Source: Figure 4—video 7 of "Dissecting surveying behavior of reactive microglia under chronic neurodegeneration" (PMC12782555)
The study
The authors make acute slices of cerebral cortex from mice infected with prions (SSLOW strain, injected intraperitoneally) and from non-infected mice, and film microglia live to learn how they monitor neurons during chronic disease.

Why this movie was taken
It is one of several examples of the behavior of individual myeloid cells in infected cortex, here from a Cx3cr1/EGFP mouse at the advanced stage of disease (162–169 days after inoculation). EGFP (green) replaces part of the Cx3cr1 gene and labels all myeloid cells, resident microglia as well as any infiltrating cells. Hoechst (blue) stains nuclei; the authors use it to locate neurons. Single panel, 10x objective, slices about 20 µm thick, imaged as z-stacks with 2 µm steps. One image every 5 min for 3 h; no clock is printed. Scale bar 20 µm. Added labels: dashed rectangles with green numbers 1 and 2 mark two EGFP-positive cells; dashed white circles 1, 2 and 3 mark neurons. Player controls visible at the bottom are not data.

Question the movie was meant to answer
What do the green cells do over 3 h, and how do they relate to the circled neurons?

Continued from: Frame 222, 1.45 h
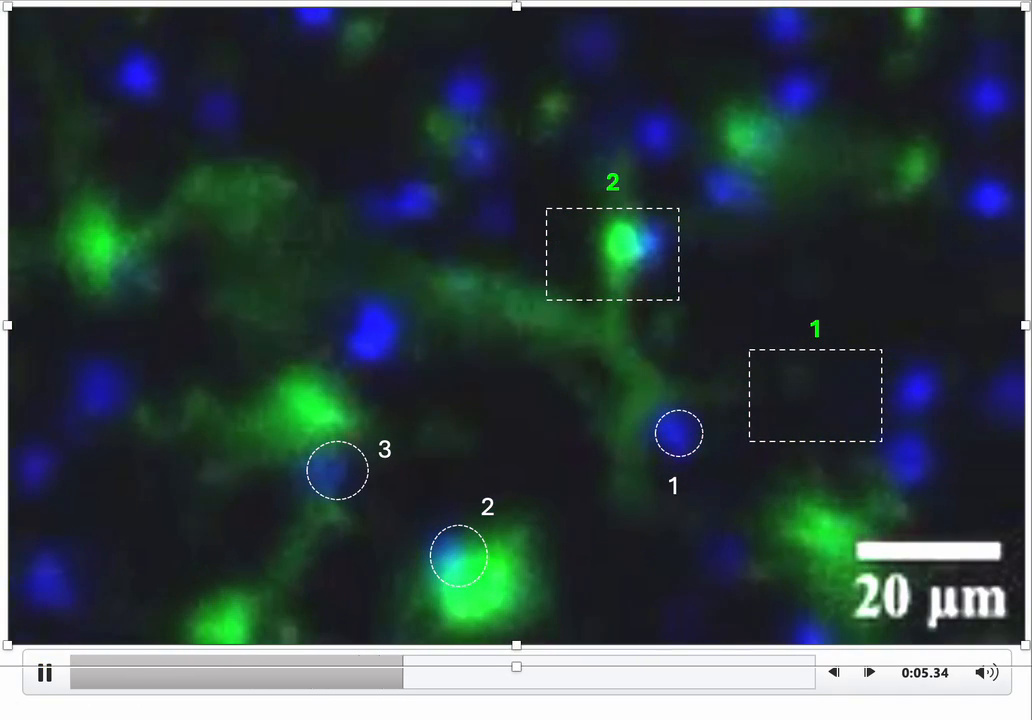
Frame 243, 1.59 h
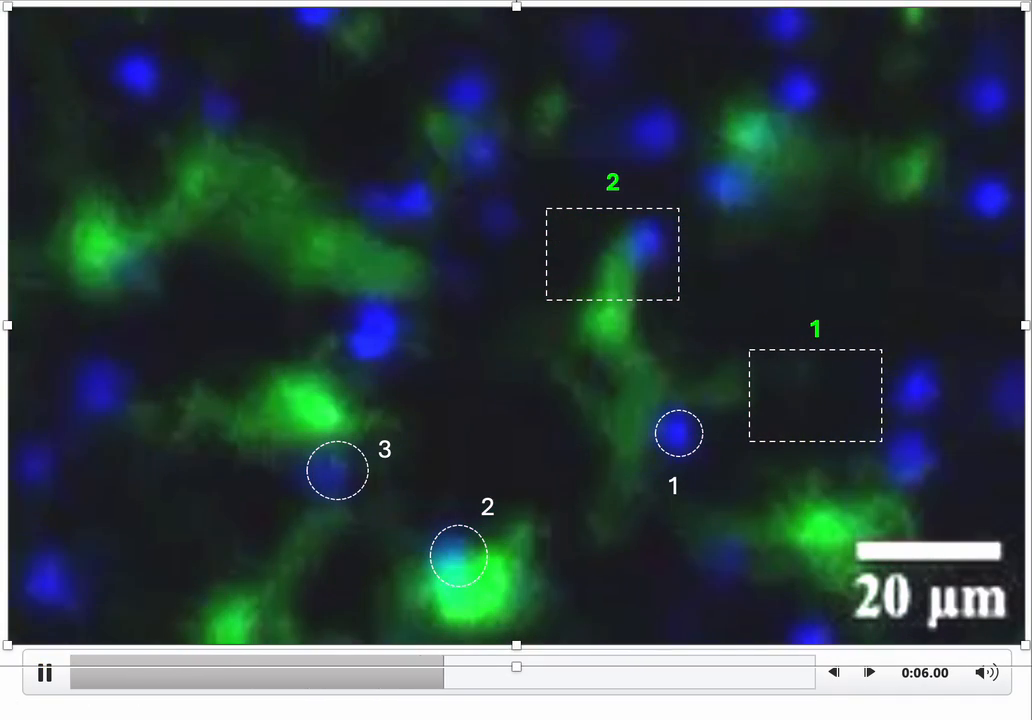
Cell 1 has crawled clear of neuron 1. Over two image steps (about 10 min) its link to cell 2 thins to a tapered tail, then disappears, and its rear edge advances about 25 µm. EGFP fills the arched sheet ahead, so that sheet was probably cell 1's leading end rather than the leftmost cell's, although the two still join. A faint nucleus that overlapped cell 1 stays put and is left bare behind it, so the cell is passing over or under other cells.

Cell 2, which had stayed still, now moves. In the second step its EGFP slides about 10 µm along its process toward neuron 1, leaving the adjacent nucleus behind. That nucleus either lags or belongs to another cell. Such a jump resembles a body following its anchored process. Side branches appear near neuron 1, whose nucleus remains uncovered.

At neuron 3, the lower arm's tip fades, weakening the case for commitment there. The cell at neuron 2 stays, raising a short projection.

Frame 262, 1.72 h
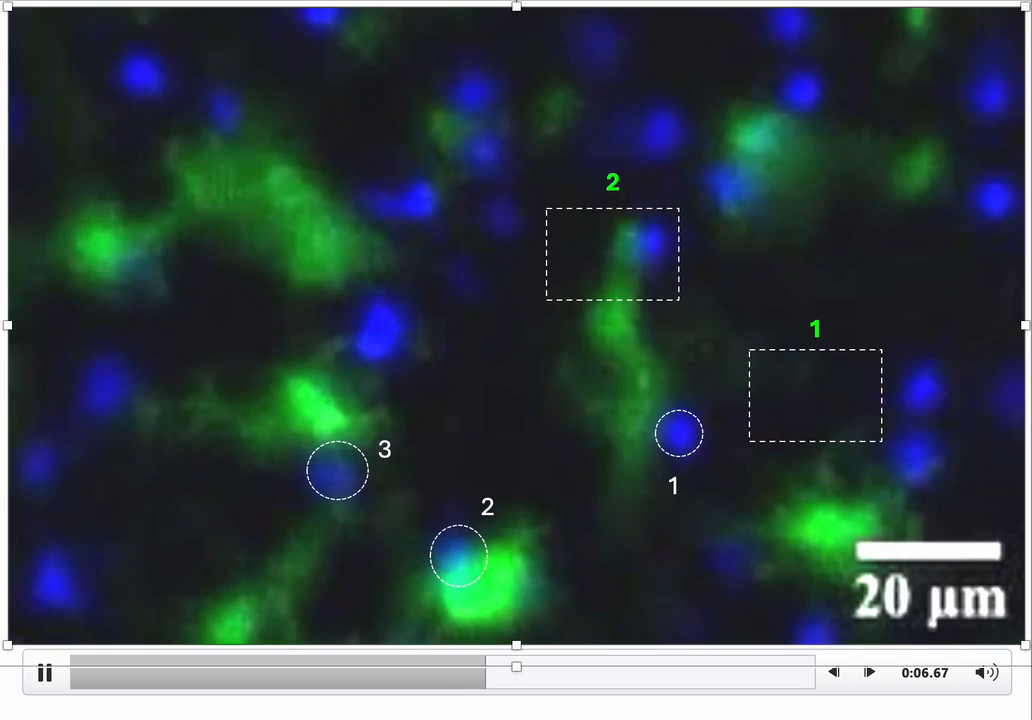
Cell 1 is probably hauling in its rear after crawling clear of neuron 1. Over two image steps (about 10 min), its trailing edge retreats roughly 8 µm toward the arched front, against slight tissue drift, while the front hardly advances. EGFP gathers into a denser mass at the rear, so the cell shortens and thickens, as actomyosin contraction would do, though a tilt in depth could contribute. It still joins the leftmost cell.

Cell 2 does not continue its jump. EGFP streaks from its body down the arm to neuron 1's flank in the first step and evens out in the second. The branch passing the neuron brightens to about 10 µm in the first step, toward cell 1's old site, and is gone in the second, and the lowest tip shortens. This suggests a short probe followed by pruning down to one main arm. Its rear again overlaps the adjacent nucleus, so my reading that it had left that nucleus behind was premature; the nucleus could be its own.

At neuron 3, the lower arm holds its length and brightness, so the dimming at its tip has not progressed, while the cell above stays close. The cell at neuron 2 remains in place.

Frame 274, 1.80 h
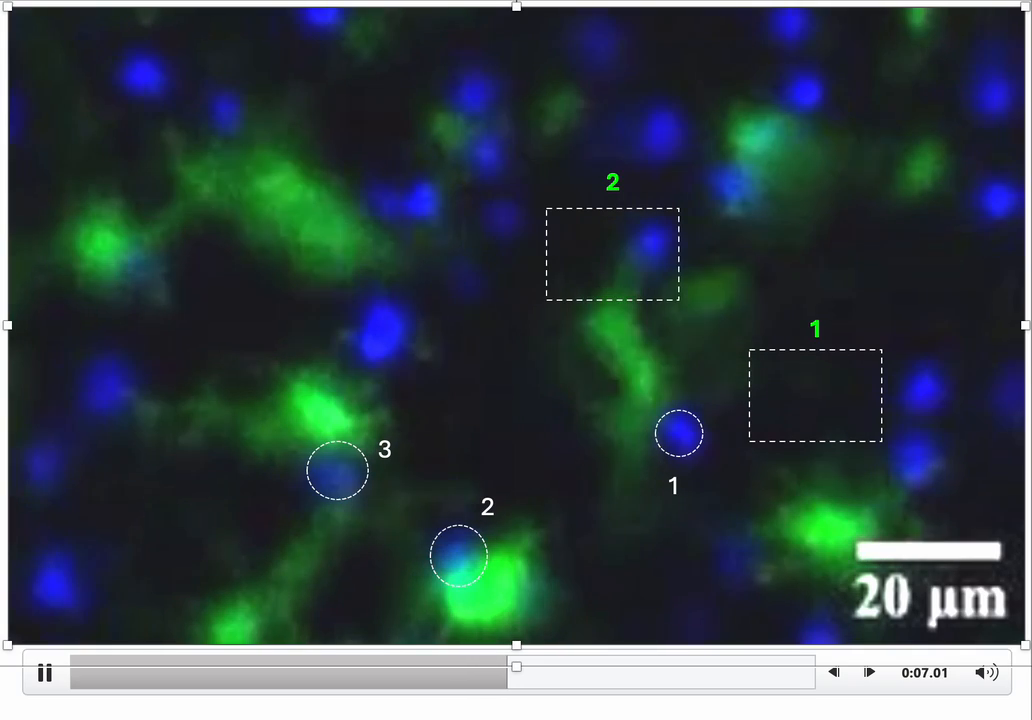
Cell 2 is again shifting its contents toward neuron 1. In one image step (about 5 min), EGFP beside the nucleus at its rear fades to a faint strand, while the middle of its arm becomes denser and still ends at the neuron's flank. Most nuclei move by less than 1 µm, so this is not drift. The emptied rear reopens the question of whether that nucleus belongs to cell 2.

A new EGFP-positive patch, about 8 µm long, appears roughly 12 µm to the side of cell 2, with faint haze between it and neuron 1. It could be a new branch, but its abrupt appearance without a clear link fits another cell's process entering focus equally well.

Cell 1 stops hauling in its rear: its arch fills into a diagonal mass, with a dim fringe spreading backward. Below neuron 3, the arm becomes continuous again toward the neuron, so its fading was not a lasting withdrawal. The cells above neuron 3 and at neuron 2 stay.

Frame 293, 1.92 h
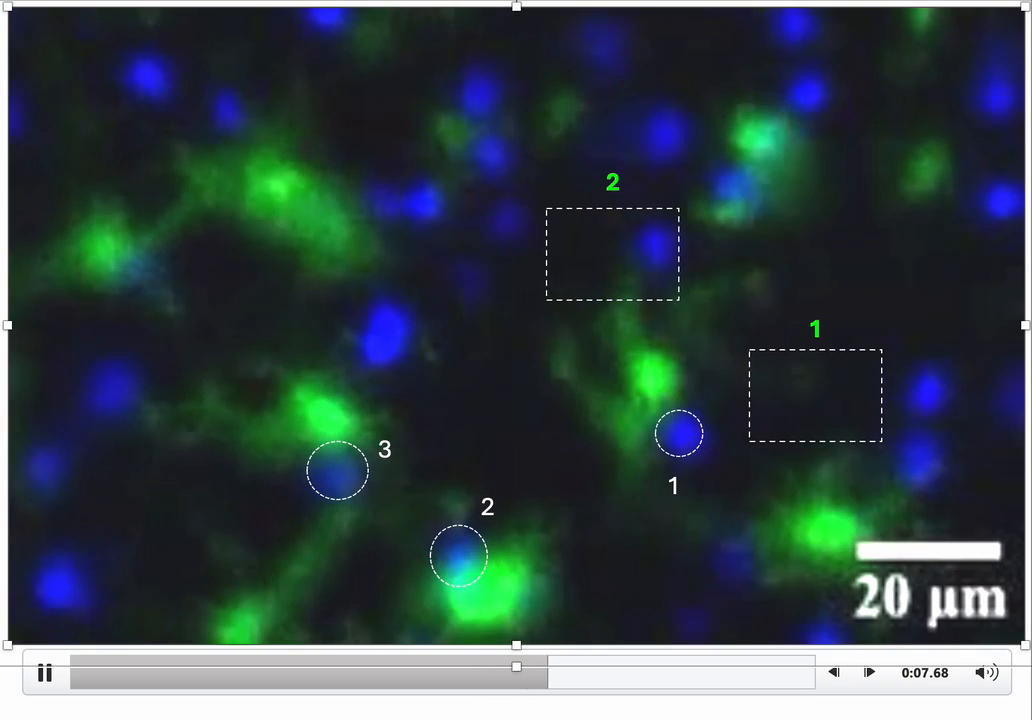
Cell 2 now appears to bring its body up to neuron 1. In the first of two image steps (about 10 min) it stays an evenly filled column still joined to the nucleus at its rear; in the second, EGFP condenses into a bright, round body about 6–7 µm across, centred roughly 9 µm from the neuron's nucleus and 17 µm beyond the rear nucleus, which is left bare. Nuclei drift only about 0.5 µm. Pulling the body along an anchored arm would fit, though rounding or a rise into focus could add brightness. The rear nucleus is thus probably another cell's. Branches now splay from the body, one along the neuron's flank, but the neuron is not covered.

The side patch thins to a strand running back toward cell 2, so it may have been cell 2's branch after all.

The upper-right microglion's sheet shrinks while EGFP appears on the far side of its neighbouring nucleus. The lower-right cell reaches briefly toward a nucleus, then withdraws. Associations at neurons 2 and 3 persist.

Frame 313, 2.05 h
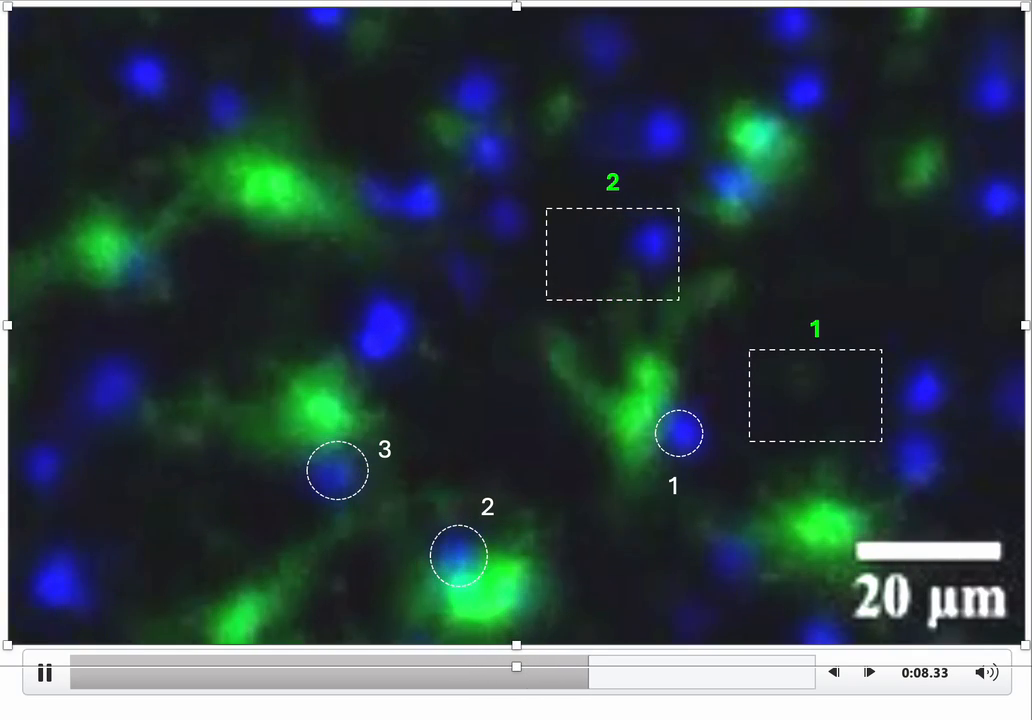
Cell 2 settles along neuron 1 instead of staying a compact ball. Over two image steps (about 10 min), its round body stretches, mostly in the first step, into a dense column along the neuron's flank, with its brightest part about 4 µm closer to the flank, beyond the 0.5–1 µm drift. Spreading along the neuron would fit, so last note's rounding was brief. The nucleus stays uncovered, which argues for apposition rather than engulfment, though depth could hide membrane contact.

Cell 2 also keeps two branches pointing away from the neuron. One fills out into an arm about 12 µm long; the other reaches back to the side patch, with a blunter tip, supporting that patch as its own. It is probably still surveying while its body holds position.

Cell 1 again draws in its rear: the trailing end dims and EGFP gathers in a central body, probably through contraction. Below neuron 3, the arm thins and tilts away, weakening that association, while the cells above it and at neuron 2 stay.

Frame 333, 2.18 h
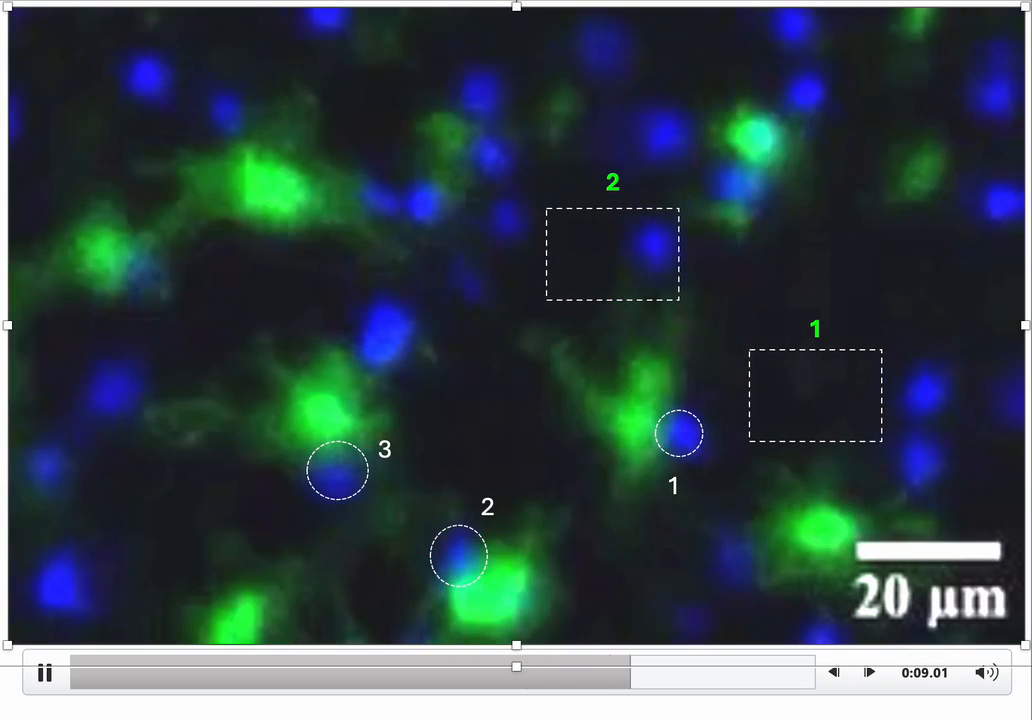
The microglion below neuron 3 appears to withdraw from it. Over two image steps (about 10 min), its arm dims but still points at the neuron in the first step. By the second it is gone over most of its length, roughly 12 µm on the side nearest the neuron, leaving a compact body with a faint stump and a few strands. Loss of adhesion followed by retraction would fit, and would make this contact transient probing, although it had lasted well over half an hour. However, several other cells also show denser bodies and finer filaments, so a small focus change may exaggerate the loss.

The cell above stays: its dense body now overlaps the neuron's upper edge, little beyond the roughly 0.5 µm drift, while fine processes radiate from the other side. It is probably surveying while holding its place.

Cell 2 trims its outward reach: the branch to the side patch disappears in the first step, and the other thins to a filament. Its EGFP is densest against neuron 1's flank, whose nucleus stays uncovered, supporting apposition. Cell 1's body becomes denser without advancing, and the cell at neuron 2 stays.

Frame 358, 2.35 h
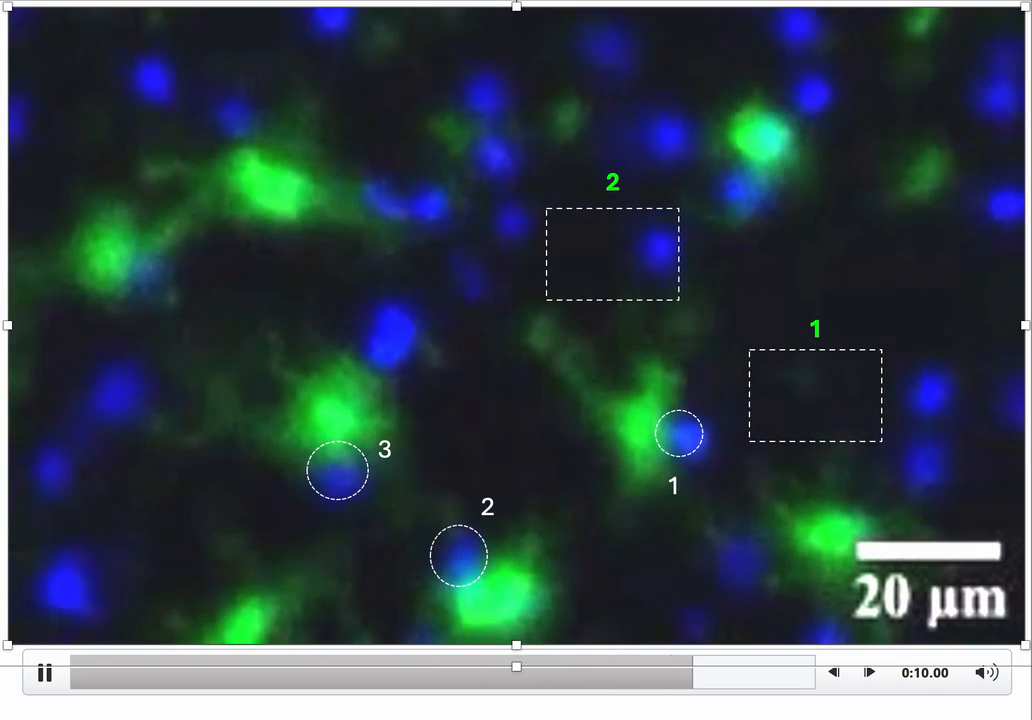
Cell 2 keeps its body against neuron 1 while it rebuilds an arm pointing away. Over three image steps (about 15 min), the filament facing away from the neuron thickens and gains a blunt, knob-like tip, becoming an arm about 14 µm long. Its base and tip fill together, so cytoplasm probably flows into an existing branch, though a rise into focus could contribute. The body broadens and its brightest part moves about 2 µm toward the flank, beyond the roughly 0.7 µm drift, while the upper branch shortens in the last step. EGFP only meets the nucleus's near edge, again favouring apposition while surveying continues elsewhere.

The cell above neuron 3 stays at its upper edge but loses its long, looped process on the other side. Below neuron 3, a dim process about 8–10 µm long regrows from the second step, aimed between neurons 2 and 3. It stays well short of neuron 3, so the contact is not restored, but the cell is still probing. The upper-right cell's EGFP beyond its neighbouring nucleus fades, so that extension was transient. Cell 1 reshapes its processes without advancing, and the cell at neuron 2 stays.

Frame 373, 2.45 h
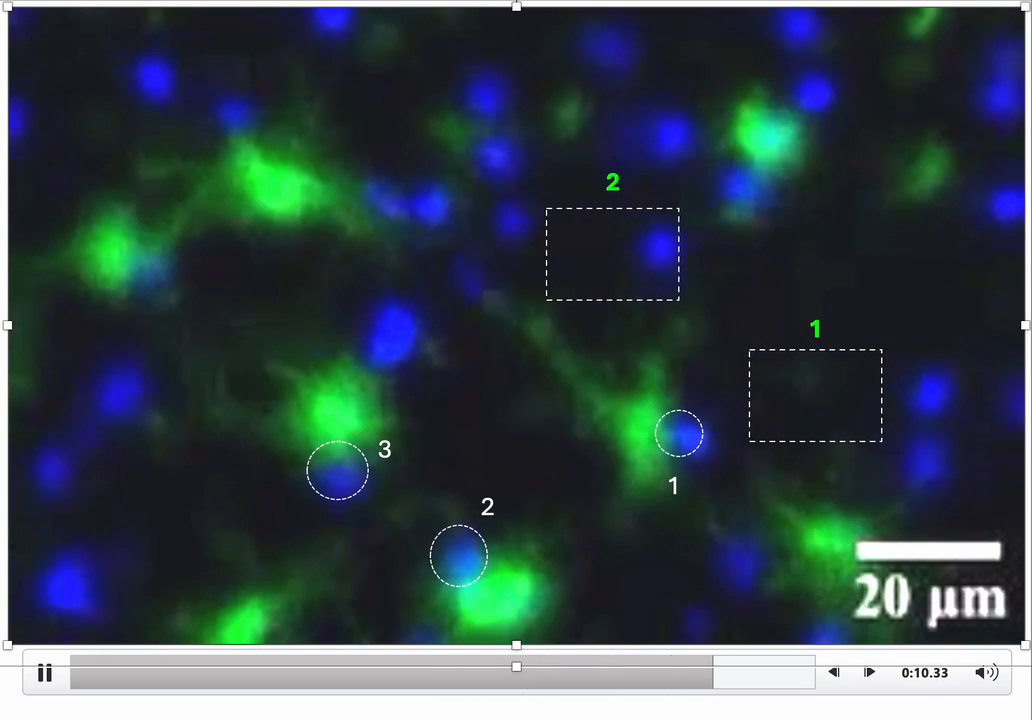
Cell 2 is probing away from neuron 1 while its body keeps its place at the neuron. In one image step (about 5 min), its outward arm reaches roughly 7 µm farther, well beyond the drift of about 0.5 µm, and its blunt tip gives way to a thin, tapering one. That is about 1.4 µm/min, so actin-driven extension is plausible, though a distal stretch coming into focus would look similar. The body dims and narrows slightly as the arm grows, perhaps feeding it cytoplasm, and EGFP still meets only the near edge of the neuron's nucleus.

The lower-right microglion loosens its compact body: EGFP dims at its centre, spreads into a skirt below, and thin processes appear on the upper side. This looks like a return to surveying, with depth a possible contributor. The upper-right cell regains a faint EGFP patch beyond its neighbouring nucleus, suggesting repeated sampling. EGFP overlaps neuron 2's nucleus a little more, so that association persists, as does the one above neuron 3.

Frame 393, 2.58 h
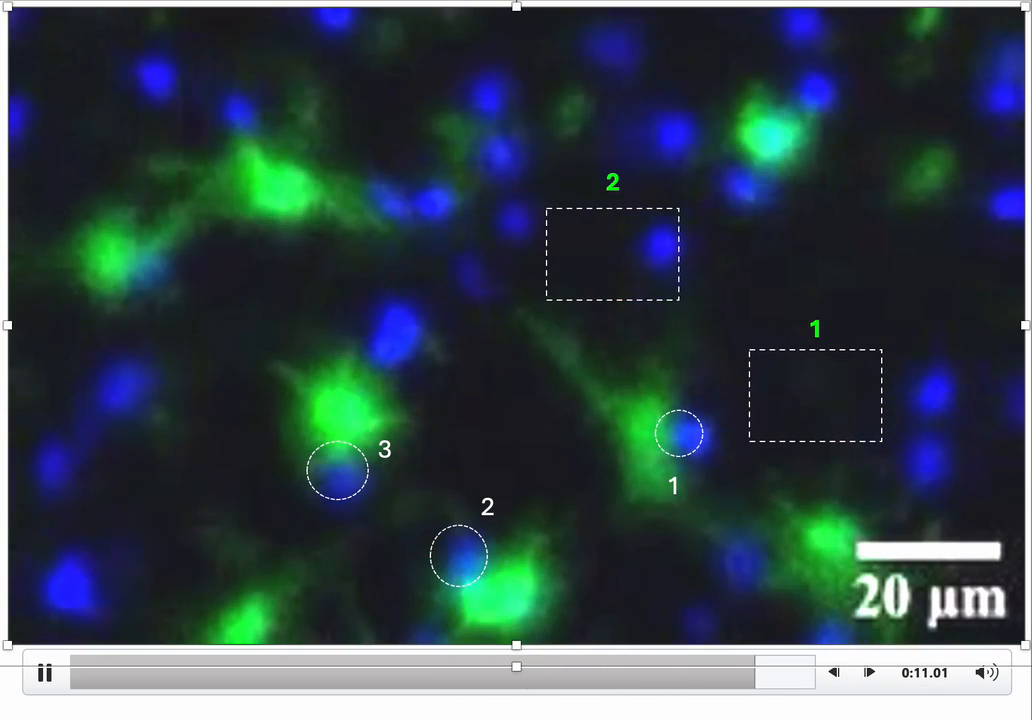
Cell 2 pulls its arm back and then partly re-extends it while its body stays beside neuron 1. Over two image steps (about 10 min), the arm first shortens by roughly 5–6 µm, then reappears as a thinner, straighter filament that stops a few micrometres short of its earlier reach. The upper branch fades, leaving one main outward probe. Actin-driven cycling of a single branch would fit, with depth a possible contributor. EGFP still meets only the near edge of the neuron's nucleus, and drift is about 0.5 µm, so apposition continues without visible engulfment.

Above neuron 3, the microglion grows denser and sprouts short spikes, one on its far side from cell 2 and one toward cell 2, while keeping its place at the neuron's edge: local sampling without travel.

Cell 1 also holds its body in place; its link to the leftmost cell brightens in the second step, though which cell owns it is unclear. The upper-right cell's EGFP beyond its neighbouring nucleus fades again, consistent with brief sampling. EGFP recedes slightly from neuron 2's nucleus, but that association persists.

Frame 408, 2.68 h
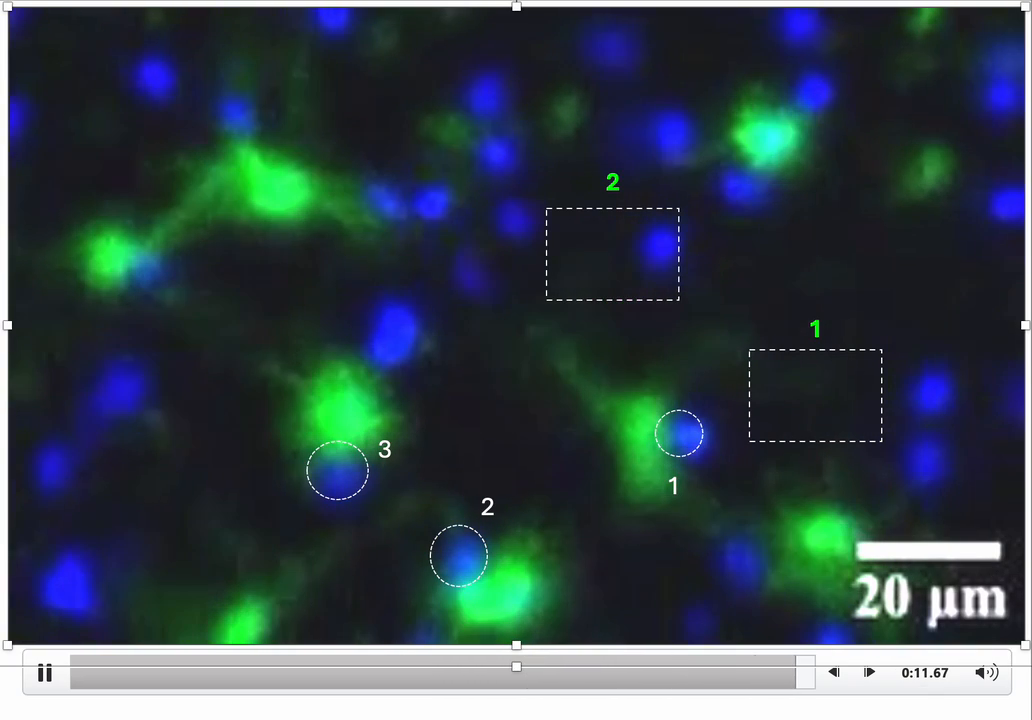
Cell 2 withdraws its outward arm while its body stays beside neuron 1. Over two image steps (about 10 min), the filament first shortens by about 3 µm and gains a blunt tip, then its outer half fades to a frayed haze and leaves a short stump. The thin strand toward the lower-right cell also disappears in the first step, while a very faint process appears on the side facing cell 1's old site. This looks like turnover of surveying branches around a settled body, with depth a possible contributor. EGFP still meets only the near edge of the neuron's nucleus, so apposition continues without visible engulfment.

Above neuron 3, the microglion loses the spike that faced cell 2 and its opposite spike dims, so those probes were short-lived; its body keeps overlapping the neuron's edge. The link between cell 1 and the leftmost cell persists and sharpens without either body travelling, but its ownership remains unclear. The lower-right cell sends up a fine spike, and the cell at neuron 2 stays.

